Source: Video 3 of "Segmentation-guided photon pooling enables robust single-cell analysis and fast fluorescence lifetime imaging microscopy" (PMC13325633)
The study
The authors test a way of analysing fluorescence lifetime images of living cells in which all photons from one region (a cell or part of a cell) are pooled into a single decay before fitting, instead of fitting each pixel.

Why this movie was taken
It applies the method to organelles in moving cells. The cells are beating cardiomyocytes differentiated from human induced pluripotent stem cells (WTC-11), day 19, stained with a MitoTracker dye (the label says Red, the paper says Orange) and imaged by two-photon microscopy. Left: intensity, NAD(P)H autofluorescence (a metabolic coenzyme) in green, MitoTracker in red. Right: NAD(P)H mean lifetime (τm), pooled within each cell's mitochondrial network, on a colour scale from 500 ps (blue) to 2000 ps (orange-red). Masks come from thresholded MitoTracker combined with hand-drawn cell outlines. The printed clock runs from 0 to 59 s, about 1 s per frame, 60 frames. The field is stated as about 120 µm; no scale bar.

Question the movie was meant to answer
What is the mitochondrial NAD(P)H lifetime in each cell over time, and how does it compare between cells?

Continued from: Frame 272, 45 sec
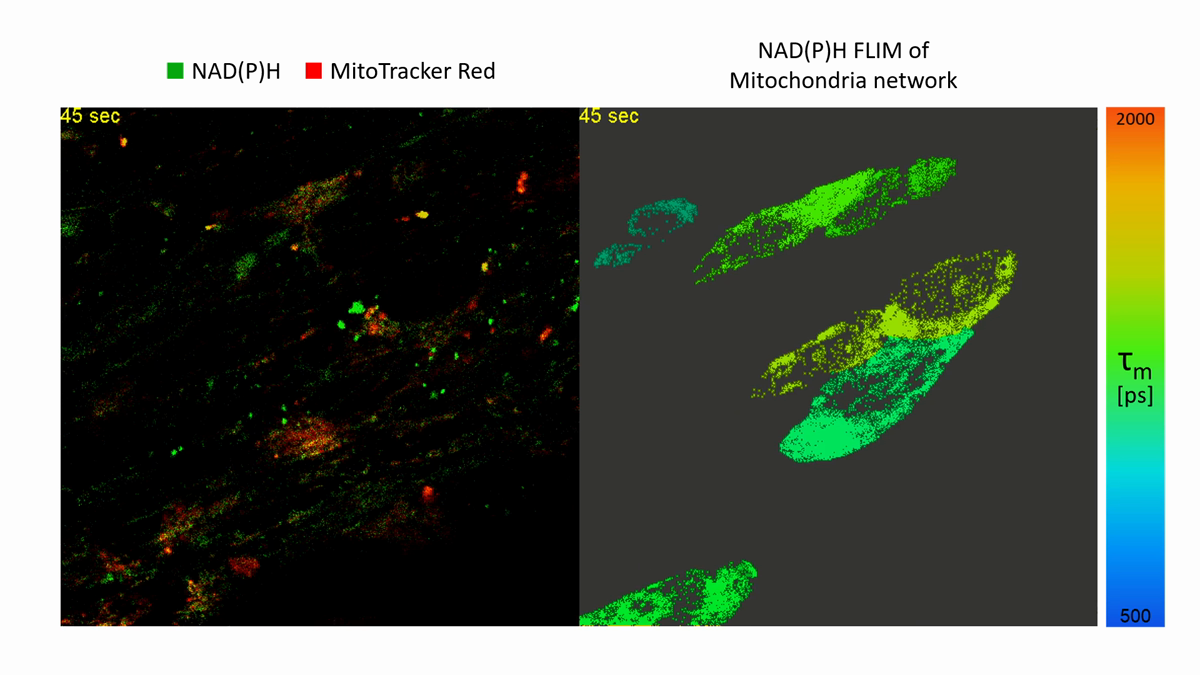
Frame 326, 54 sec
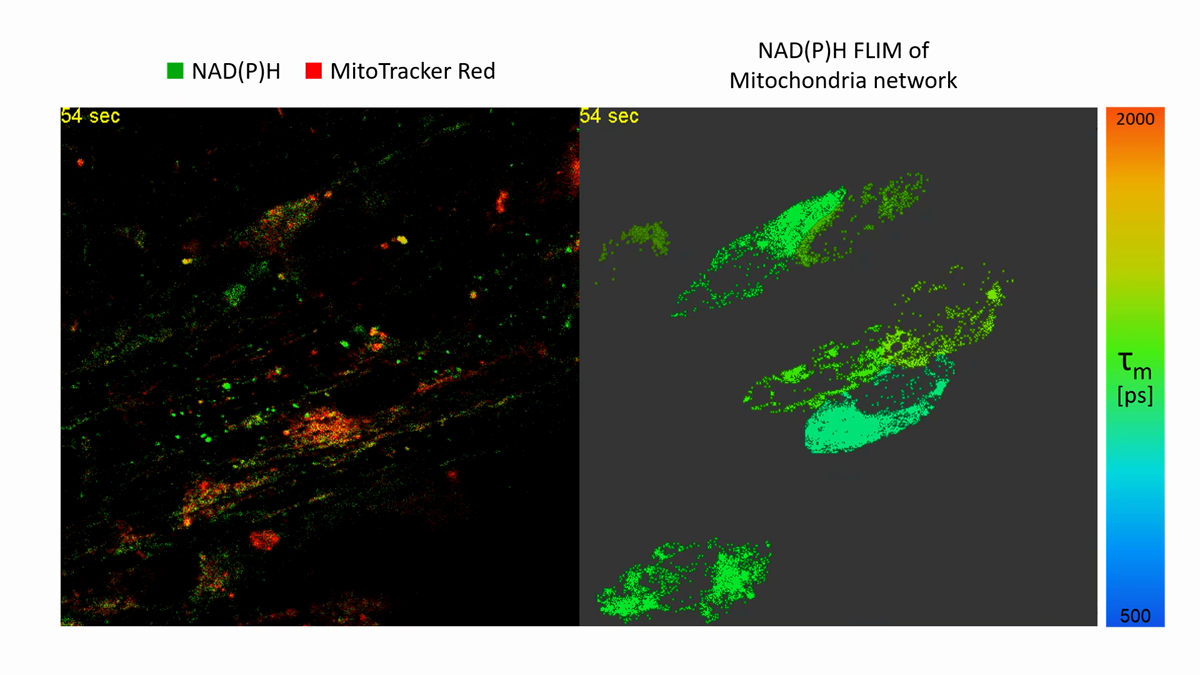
The cardiomyocytes keep beating and recovering elastically, with no lasting shortening. The section now catches them drawn together: compared with 45 s, the upper network has moved about 8 µm and lies about 6 µm nearer the lower cell, whose mitochondria again ring its probable nucleus. MitoTracker strands are sharper than at 45 s, so part of that dimming came from position. But they remain about a quarter dimmer than in this position at 36 s, so signal is still being lost, probably by bleaching.

The cells' NAD(P)H differences are only partly stable. The lower cell's dense network stays near 1075–1190 ps through every position sampled, consistent with its own coenzyme binding balance or simply with its larger signal. The central outlier reads about 1700 ps at 49 s and 1645 at 53 s but about 1320–1380 at 50–52 s and 1305 now, slightly below its right-hand neighbour. It is therefore not reliably longest.

The smallest network falls to roughly 770 ps at 52 s and rebounds within a second, probably through sparse photons rather than a sudden release of NADH from enzymes. The bottom cell reaches about 1400 ps at 51 s, then returns to about 1190, giving no sign of a steady metabolic drift, although it stays longer than the lower cell throughout.

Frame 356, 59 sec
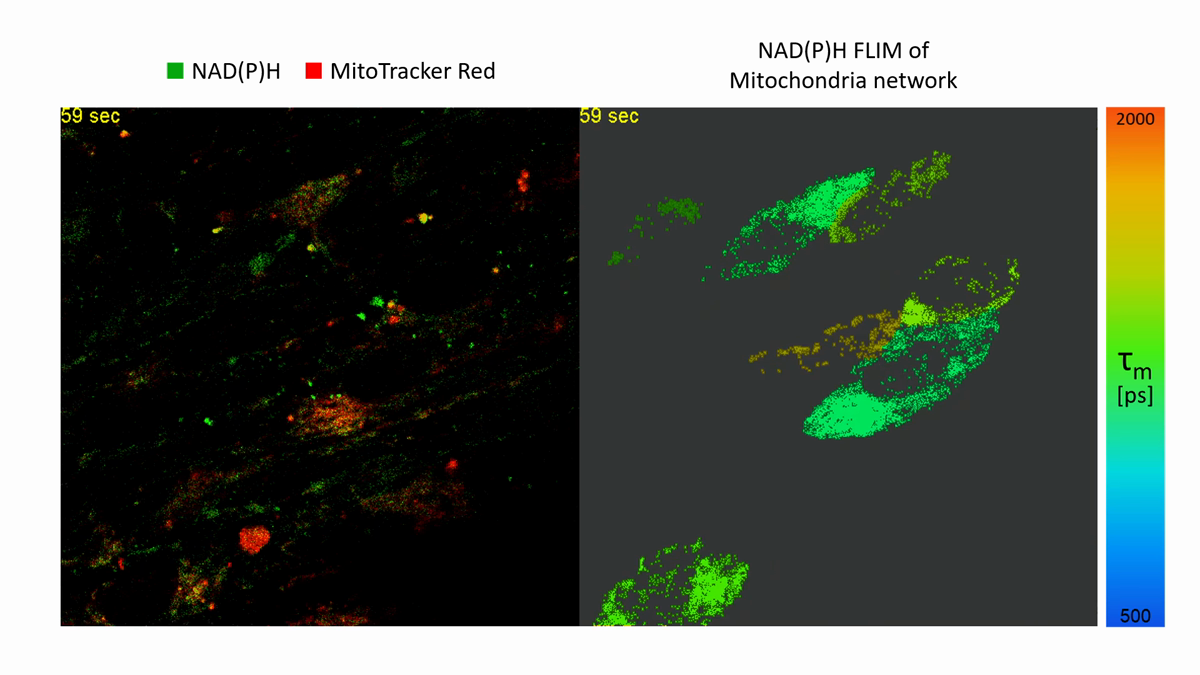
The cardiomyocytes finish the minute still beating. At 56 s every network is back near its 0 s position, the sheet draws together at 58 s, and at 59 s the upper network has returned while the lower cell and the cluster beside the bottom cell remain drawn in. The parts of the sheet are therefore caught at different beat phases, perhaps partly because each image takes about a second to scan.

In the shared position at 56 s, MitoTracker has fallen to about a quarter of its 0 s level and the NAD(P)H channel to about a third. The loss is uneven: the lower cell's dense network keeps nearly all its NAD(P)H-channel signal, while the bottom cell loses about 70%. Bleaching alone should be more even, so a focus change or different dye and coenzyme retention may add to it.

NAD(P)H lifetime is not clearly tied to the cycle. The large upper cell rises from about 1180 to 1400 ps by 57 s, then falls to about 1155, with its network at rest both times. At 56 s MitoTracker is dim but the masks fill in, probably admitting cytosolic NAD(P)H.

The central outlier returns from about 1305 to 1615 ps, reading about 1515 with its fullest mask. The lower cell holds about 1095–1125 ps throughout, the most secure late cell difference; calcium-linked control remains untested.

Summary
In these iPSC-derived cardiomyocytes, myofibrils contract and probably carry the mitochondria packed beside them. The mitochondria hold NAD(P)H, whose mean lifetime depends mainly on how much is enzyme-bound and to which enzymes.

The sheet kept beating for the full minute. Networks moved about 5–9 µm and the distance between upper and bottom cells shortened by about 14% (93 to 80 µm). They returned to within 1–2 µm of their starting places, as at 5, 16, 45 and 56 s, with no lasting shortening.

Lifetimes did not clearly follow this cycle. The central outlier fell from near 2000 ps (0 s) to about 1500 (4 s), then ranged between about 1190 and 1950, ending near 1615. The lower cell shortened from about 1330 ps (0 s) and 1285 (16 s) to 1075–1185 (31–59 s). The bottom cell lengthened from about 1070–1180 (to 32 s) to 1140–1410 (33–59 s). Once slow drift is removed, no two cells' lifetimes rise and fall together, which argues against a shared metabolic signal.

MitoTracker and the NAD(P)H channel faded steadily, to about a quarter and a third of their starting levels in the same position, so focus explains only the beat-to-beat dimming.

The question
The movie answers partly. Most mitochondrial networks read about 1050–1500 ps, and each cell can be followed through its motion. The central outlier is longest in 47 of 60 samples, but its right-hand neighbour equals or exceeds it at 36, 45 and 54 s among others. The lower cell is longer than the bottom cell in nearly every sample up to 28 s and shorter in every one from 33 s, so most rankings hold only for a period. Swings of 200–400 ps within seconds occur in single cells. At most, the large upper and bottom cells show a weak dependence on position in the second half, which does not survive allowing for seven cells. Masks that later fill the hand-drawn outlines (45, 56 s) probably admit cytosolic NAD(P)H, and cell masks sometimes trade mitochondria or, at 36 s, nearly exchange values. Without error bars or photon counts, cell differences cannot be separated cleanly from noise.

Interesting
1. The fading is uneven. The lower cell's dense network keeps about 95% of its NAD(P)H-channel signal and 60% of its MitoTracker, while the bottom cell keeps about 30% and 15%. Photobleaching is likeliest overall, but should be more even, so a focus change, loss of membrane potential or coenzyme differences may add to it. I am confident of the fading, not its cause. Varying laser power, adding a dark interval, z-stacks and a ratiometric potential dye would test this.

2. The roughly 5–6 s cycle is probably a faster rhythm aliased by one-second sampling. Only about 11 of 60 samples catch the sheet near rest, whereas in other hiPSC-cardiomyocytes contraction plus relaxation takes about 0.4–1 s with almost no hold (PMC3984432). The upper network is also drawn in, at rest and drawn in again at 7, 8 and 9 s. An advance of just under or over one beat per sample would mean about 50 or 70 beats per minute. I am fairly confident of aliasing, not of the rate. Fast brightfield or calcium imaging, with pacing, would settle it.

3. The lower and bottom cells drift in opposite directions, by about 150–200 ps, and cross at about 30 s. The bottom cell lengthens as its signal falls several-fold; the lower cell, whose NAD(P)H-channel signal persists, shortens and becomes steadier. This could mean separate redox or binding changes, or masks and background mattering more as the dye fades. My confidence in a metabolic cause is low. Fixed masks from a genetically encoded mitochondrial marker, photon-matched fits, and rotenone or FCCP would test it.

